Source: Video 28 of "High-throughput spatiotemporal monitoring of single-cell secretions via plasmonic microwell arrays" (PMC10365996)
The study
The authors place single cells in open microwells on a gold nanohole array coated with capture receptors. Binding of a target to the surface changes the transmitted near-infrared light, which a camera records without labels.

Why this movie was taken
To try the system on interleukin-2 (IL-2), a smaller molecule than the antibodies used in the main tests. One mouse EL-4 cell, treated with a stimulation cocktail (PMA and ionomycin), sits on a surface carrying anti-IL-2 antibody. This is a computed map, not a direct image of the cell (the optical view is Video 27). Colour is absolute intensity change from the first image, background-corrected: dark blue 0, red 3000 (units not printed). Pixels the cell has occupied are masked out by cell tracking. The dotted circle is unlabelled; it may be the well border or the analysis region. Clock in minutes, 0 to 420, about 10 min per frame; no scale bar.

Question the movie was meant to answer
Does the surface signal around this cell change over time, and if so when, where and how much?

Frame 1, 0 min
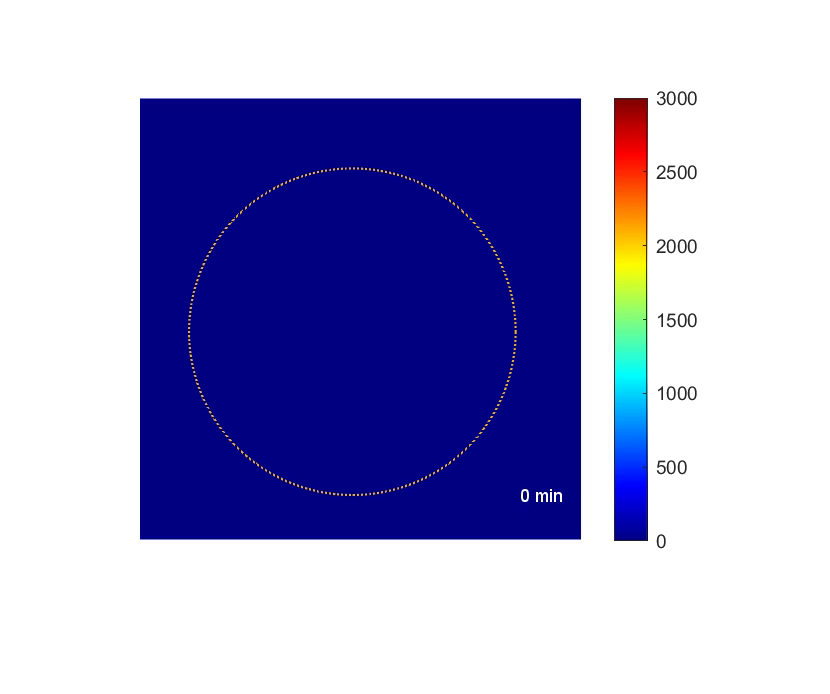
A single EL-4 cell, a mouse T-lymphoma line, is being pushed to make IL-2 while the anti-IL-2 antibody beneath and around it waits to capture what it releases. In T cells generally, PMA and ionomycin bypass the antigen receptor: PMA stands in for diacylglycerol and drives protein kinase C and Ras, leading to AP-1 and NF-κB, while ionomycin raises calcium so that calcineurin sends NFAT into the nucleus. Together these factors switch on the Il2 gene. The cytokine is mostly made anew rather than stored, so transcription, translation and passage through ER and Golgi usually delay its release by an hour or more.

Released IL-2 would diffuse, and some would bind antibody, raising the local refractive index at the gold. At roughly 15–17 kDa it adds about a tenth of an IgG's mass per binding event, so this is a demanding test. The map also shows only the size of a change, so cell contact or debris could mimic capture.

The map is uniformly zero inside and outside the circle, as it must be, because this image is its own reference. It therefore does not show that the cell is silent; any IL-2 already bound is subtracted, and the cell itself is not visible.

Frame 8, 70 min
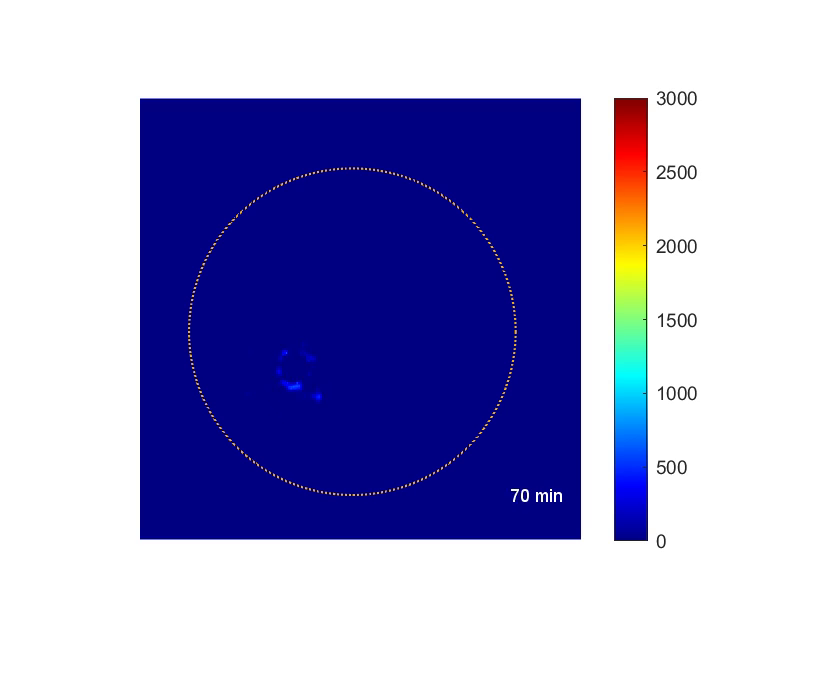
The cell has stayed in roughly one place, and a patchy ring of surface change now marks its border; the empty centre is its masked footprint. The strongest arc, on one flank, reaches about 600 of 3000, with a separate weaker spot just beyond it. The rest of the well stays near zero.

The timing argues against reading all of this as IL-2. Faint rim spots appear by 10 min, too soon for newly made cytokine, and have mostly faded by 20 min. Antibody-bound IL-2 should usually accumulate rather than vanish so quickly. More likely, the cell's edge is shifting: the matching optical view of this cell shows a bulge at its border at 0 min that has pulled in within 10–20 min.

The rim is stronger again at 50 and 70 min, when early secretion becomes plausible, and capture would be greatest beside the cell. Patchiness alone does not decide it, because the study's map of an antibody-secreting hybridoma also begins as broken rim spots. But the map of a non-secreting cell flickers to about 600 as well, so IL-2 release remains unproven.

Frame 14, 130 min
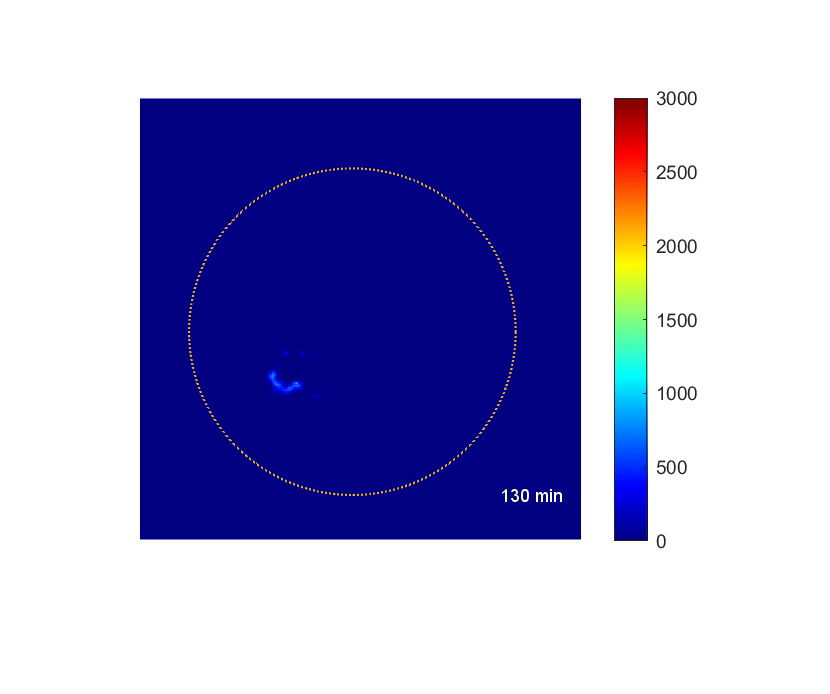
The cell's surroundings have become one-sided: surface change now gathers in a crescent along one flank, on the side nearer the circle's edge, while the opposite rim has faded to two faint spots. At 100 min there was mainly one bright spot on this flank. The crescent took shape by 110 min and has held through 130 min, mostly at 400–650, with its highest point, about 900, at 120 min.

That persistence, about two hours into stimulation, fits early IL-2 capture better than the first flickers did. T cells can aim IL-2 by turning their Golgi and centrosome toward a contact; here, any such polarity would be a guess, since PMA and ionomycin provide no directional cue. One-sidedness is not strange for a secreting cell, though: IgM-secreting cells on a similar sensor first released toward the side holding the Golgi (PMC12021086).

The crescent reaches slightly beyond the earlier ring, but the cell's optical outline has not moved out on that side, so simple outward travel of the cell is a poor explanation. Membrane contact too thin to see in that view could still contribute. The separate spot has also faded to a trace, more like a passing contact or debris than bound cytokine. There is still no broad halo.

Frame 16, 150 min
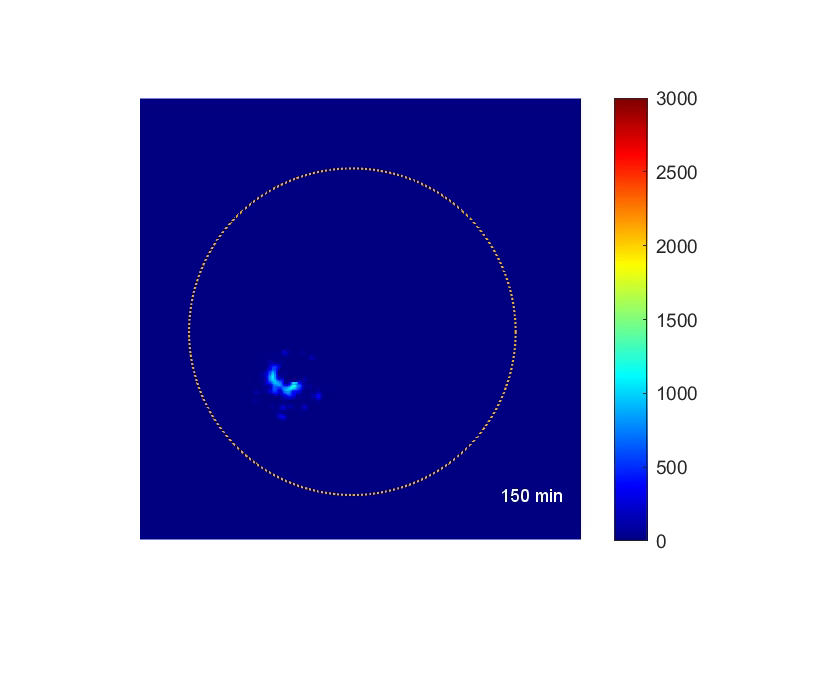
The cell's change at the surface is strengthening on the flank that was already active, the pattern expected if IL-2 release continues and antibody keeps capturing it. By 150 min the crescent has thickened and its peak has risen to about 1,200. The opposite flank behaves differently: a spot there at 140 min is gone ten minutes later, more like a brief membrane contact than bound cytokine.

Faint, separate spots of roughly 150–300 have also appeared outside the crescent, mostly on the same side. IL-2 diffuses across a cell's width in well under a minute, so released cytokine alone should grade smoothly outward over a uniform surface. Yet the study's map of an antibody-secreting hybridoma also carries scattered islands around its signal, so islands do not rule out capture. Patchy antibody, thin protrusions, shed vesicles or light diffracted by a cell changing shape could all make them.

The spot beyond the rim has brightened again in nearly the same place, so my "passing contact" reading looks weaker; a fixed particle or surface patch now seems more likely.

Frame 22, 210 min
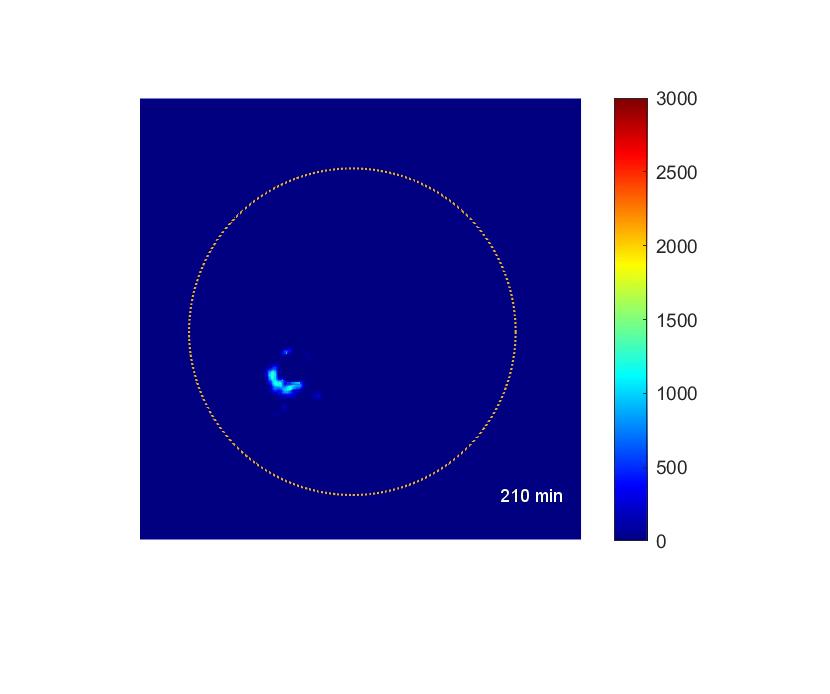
The cell's active flank carries a more continuous change than an hour ago, but only slightly more of it, so any net gain in captured IL-2 over this hour is small. In rat blood given the same two drugs, IL-2 was clearly raised within 4 to 6 hours (PMC3799516), so release by 3.5 hours is plausible. The climb was not steady. At 160 min the crescent shrank and dimmed to about half its total, and it stayed low through 180 min before recovering; by 200 min it was a nearly unbroken band. At 210 min its brightest parts reach about 1,000–1,300, and the total is roughly a tenth above 150 min.

Tightly bound IL-2 should not fall and recover like that, so part of the rise I credited to secretion at 150 min was fluctuation. The outlying spots also vanished at 160 min, and some returned in the same places, which suggests a shared optical change, perhaps focus or light diffracted by the cell, more than shed vesicles.

A spot on the opposite rim has lasted and brightened at 210 min, perhaps a local membrane contact. The crescent has not spread outward, and the cell's optical outline has not enlarged, so slow capture or closer contact under a fixed outline fits better than spreading.

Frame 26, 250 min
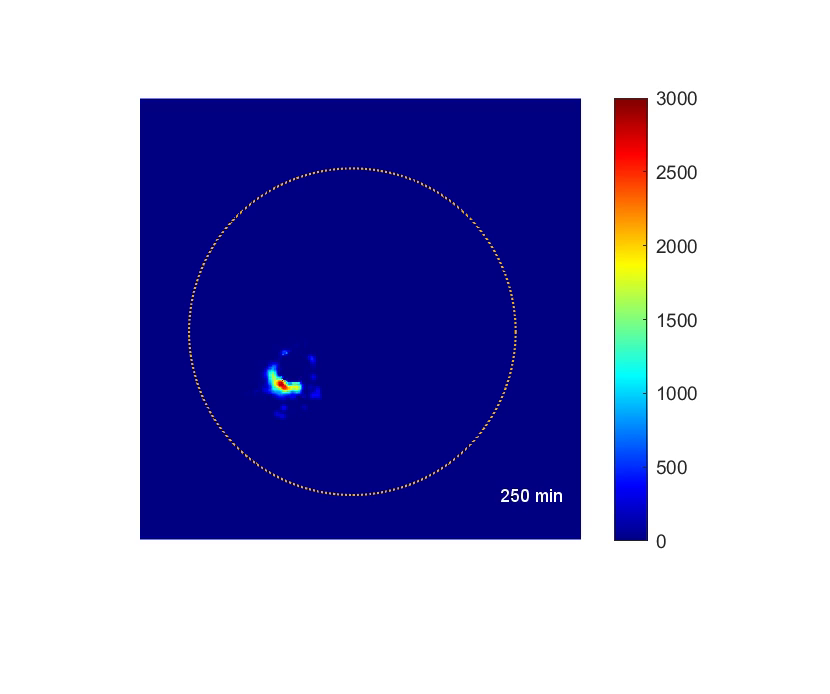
The cell's active flank is now changing the surface faster, first by a gradual climb and then by a jump. The crescent's peaks rise to about 1,700–1,900 by 220–240 min. By 250 min a small core against the masked cell edge reaches roughly 2,700–2,900, while the arms on either side stand near 1,500–1,700.

The gradual part is the best match so far for accumulating IL-2: the crescent keeps its place and gains strength without the earlier collapse. The last step is harder to credit to secretion alone. A burst of release is possible, but a small, quickly diffusing cytokine should also raise the surroundings smoothly, and the crescent has barely widened. A patch of membrane pressing onto the gold just outside the mask could produce so compact a core.

The scattered outer spots dimmed at 240 min and brightened with the jump, which again suggests a shared optical contribution. The opposite-rim spot hardly changed, so a uniform gain in brightness is unlikely.

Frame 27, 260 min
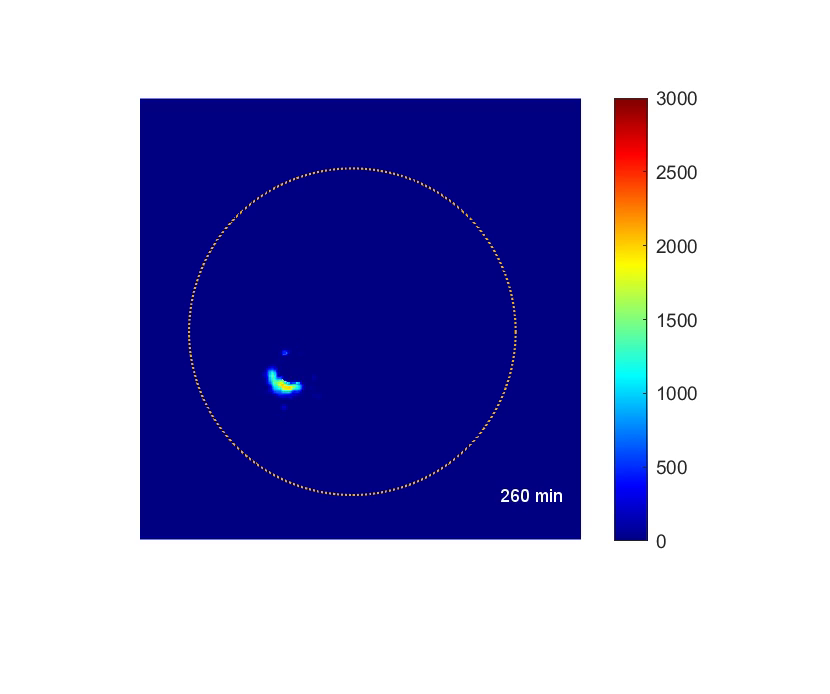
The cell's sudden gain at the surface has fully reversed within ten minutes, so most of that step was probably not captured IL-2. The core beside the masked cell edge falls from nearly 2,900 to about 2,000, and the arms drop to roughly 1,200–1,400. Antibodies chosen for capture usually release their ligand more slowly than this, and slower secretion would only flatten the rise. My 250 min statement that the surface was changing faster should be read as a brief excursion.

The crescent's peak is still near its 220–240 min strength, in the same place, although its total is somewhat below 230–240 min, so a slower gain, possibly IL-2, may persist underneath. Its peak has moved slightly along the flank, and the mask seems to bite into its inner border there. The optical outline of this cell moved by only a few per cent of its diameter from 240 to 260 min, so the excursion was not the cell travelling. Most outer spots faded together with the core while the opposite-rim spot remained, which favours light diffracted by the cell, or a change in membrane contact or cell height beneath a nearly fixed outline.

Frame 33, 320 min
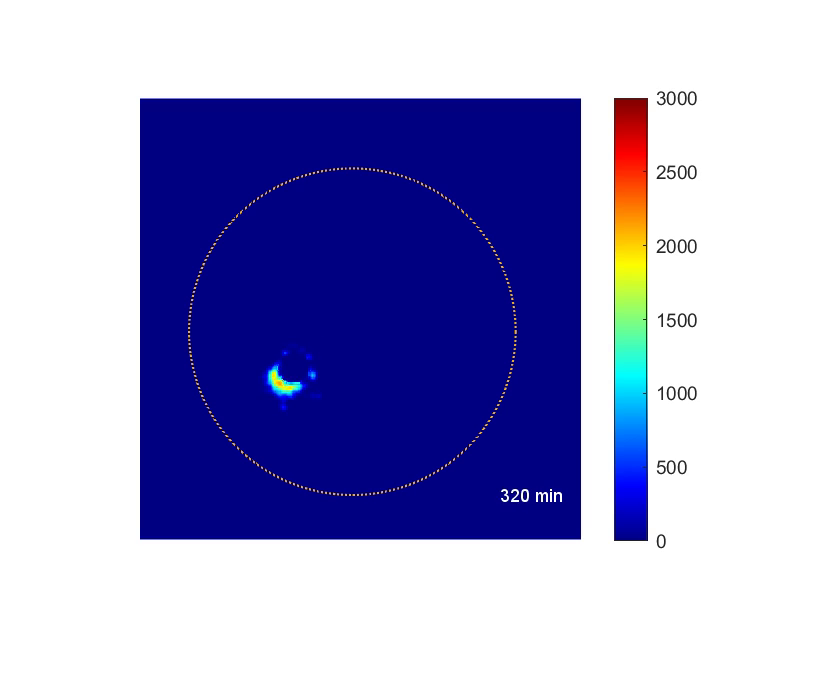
The cell still holds its strongest surface change on the same flank, but the hour's gain came as a step rather than a slow climb. From 260 to 300 min the crescent made no net progress; at 290 min it had weakened to roughly 1,300–1,600 while the opposite-rim spot flared to about 1,700 or more and stretched along the cell's side. The matching optical view shows this cell's outline drawn out to a corner at the flare at 290 min, so the cell changed shape and probably touched the gold outside the mask there. By 300 min that flare was nearly gone and the crescent had recovered. Antibody-bound IL-2 should not exchange sides like this.

The crescent then jumped at 310 min to a peak near 2,500, with a total more than half as large again, and eased to about 2,200 at 320 min. Its side arm strengthened to around 1,800 and the band thickened. Unlike the 250 min jump, most of this one has lasted ten minutes so far. Even the 290 min low exceeded the 210 min band, so a rising floor, possibly slow IL-2 capture, lies beneath the swings, though closer contact could also raise it. New spots around the opposite rim, up to about 900, look more like patchy contact than a diffusing cytokine's halo.

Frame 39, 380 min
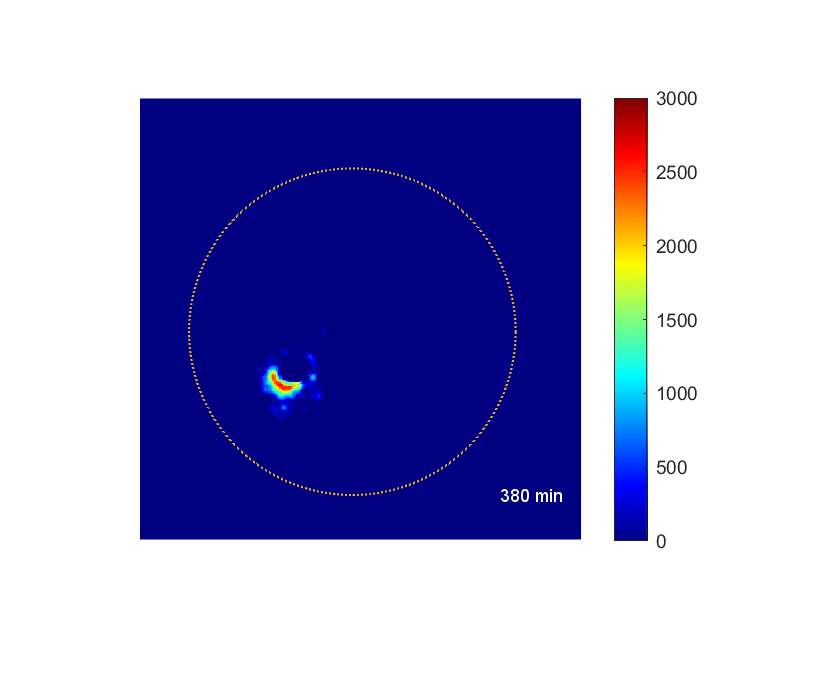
The cell now sustains a surface change on its active flank that it could reach only briefly at 250 and 310 min, which strengthens the case for slow IL-2 accumulation. From 330 min onward the crescent's peak stays above roughly 2,500, and by 380 min the high band runs along most of the flank instead of sitting in one core.

The details still show a changing contact at the cell's edge. The hottest patch nears the top of the scale at 340 min, then again at 360 min farther along the flank, while the other arm weakens. Bound IL-2 would not relocate like this, but shifting membrane contact could.

At 380 min the crescent also has a wider outer fringe, about 500–900, the nearest thing yet to a capture halo. It is lobed and one-sided, but the cell's optical outline is no larger than at the start, so plain spreading does not account for it. Several outer spots return at the same sites, so fixed surface features or diffracted light now seem likelier than the patchy contact I suggested at 320 min.

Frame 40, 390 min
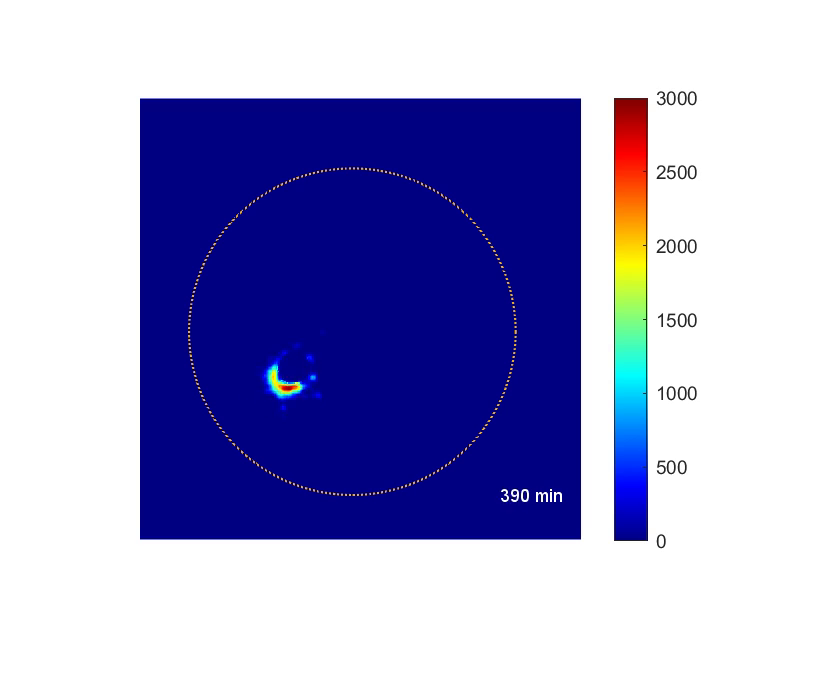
The cell has redistributed its surface change along the active flank while the total dips by about a sixth, which fits a shift in local contact better than a new burst of IL-2. Within ten minutes the peak tightens into one core at about 2,900 or more, close to the top of the scale. The neighbouring arm falls from about 2,400 to 1,800–1,900. The cell may have pressed its membrane onto the gold at the core while easing off along that arm, although the map cannot show the contact itself, and the optical outline has not moved sideways.

The wider fringe also retreats, and antibody-bound IL-2 should have stayed, which weakens the halo reading I gave at 380 min. It does not rule it out: the signal area around a known antibody-secreting hybridoma in the same study also dips by a fifth or more between frames while rising overall. The spot beyond the flank roughly halves, while the opposite-rim spot holds near 900, so overall brightness did not simply drop. Even the weakened arm exceeds most of the 290 min crescent, so slow IL-2 accumulation beneath these swings remains possible.

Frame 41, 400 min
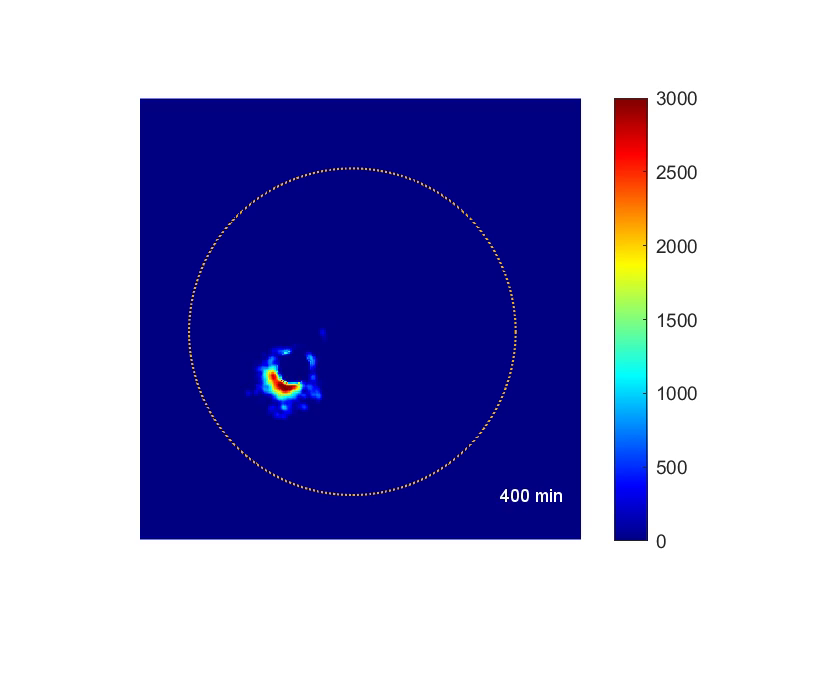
The cell's surface change jumps well past its earlier levels, and the cell itself has moved: its optical outline sits about a tenth of a cell diameter farther toward the active flank, after staying nearly still for six and a half hours. The total nearly doubles in ten minutes and exceeds 380 min by about half, too quickly and too widely to be mostly newly captured IL-2. The weakened arm climbs from about 1,800–1,900 to roughly 2,600, and the core broadens at the top of the scale, so its true peak may be hidden. The outer fringe returns wider than before, and the spot beyond the flank rises from about 300 to nearly 1,000 at its old site.

This weakens my 390 min idea that signal was redistributed along the flank: the arm, fringe and outer spots probably dipped together and then rose together. The move toward the flank could add contact and diffracted light there, although the map cannot say how much. Simple brightening is less likely, because one opposite-rim spot fades while others flare to about 900–1,200.

The flank band is now the strongest so far, so slow IL-2 accumulation remains possible beneath the step, but most of the well still stays near zero.

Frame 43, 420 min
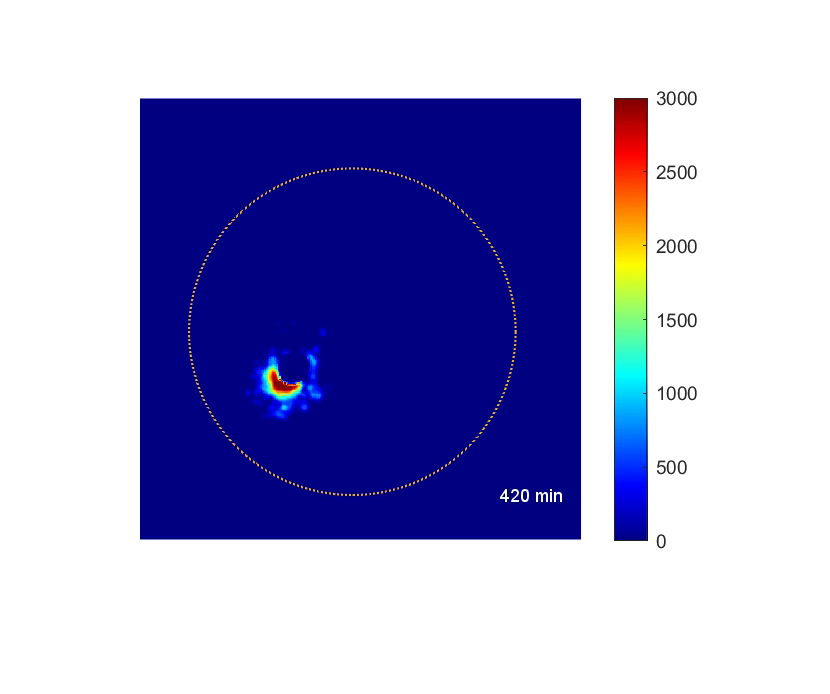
The cell ends the recording with its strongest, broadest surface change, still on the same flank, as expected if IL-2 has been accumulating on antibody there. The 400 min step has held: the crescent narrowed a little at 410 min, then filled out by 420 min, with most of its inner band at or near the top of the scale, so further gain there would be hidden. The cell has kept its move toward this flank, now about an eighth of its diameter, and its optical outline is drawn out on that side. Part of the late gain is therefore probably the cell's own edge. Meanwhile a far-rim spot near 1,200 fell to about 300 in ten minutes, more like changing contact than bound IL-2 leaving.

Over seven hours, the persistent change began at about 110–130 min, grew in uneven steps with a flat stretch from 260 to 300 min, and stayed high after 330 min. That delay and rising floor suit IL-2 made after stimulation. Before 400 min the outline neither travelled nor spread, so a moving outline cannot explain the earlier rise, though closer contact beneath it could. About 85% of the signal still lies on one flank, roughly within a cell's width, and most of the well stays near zero. Unstimulated EL-4 cells or a non-binding antibody would be the useful comparison.

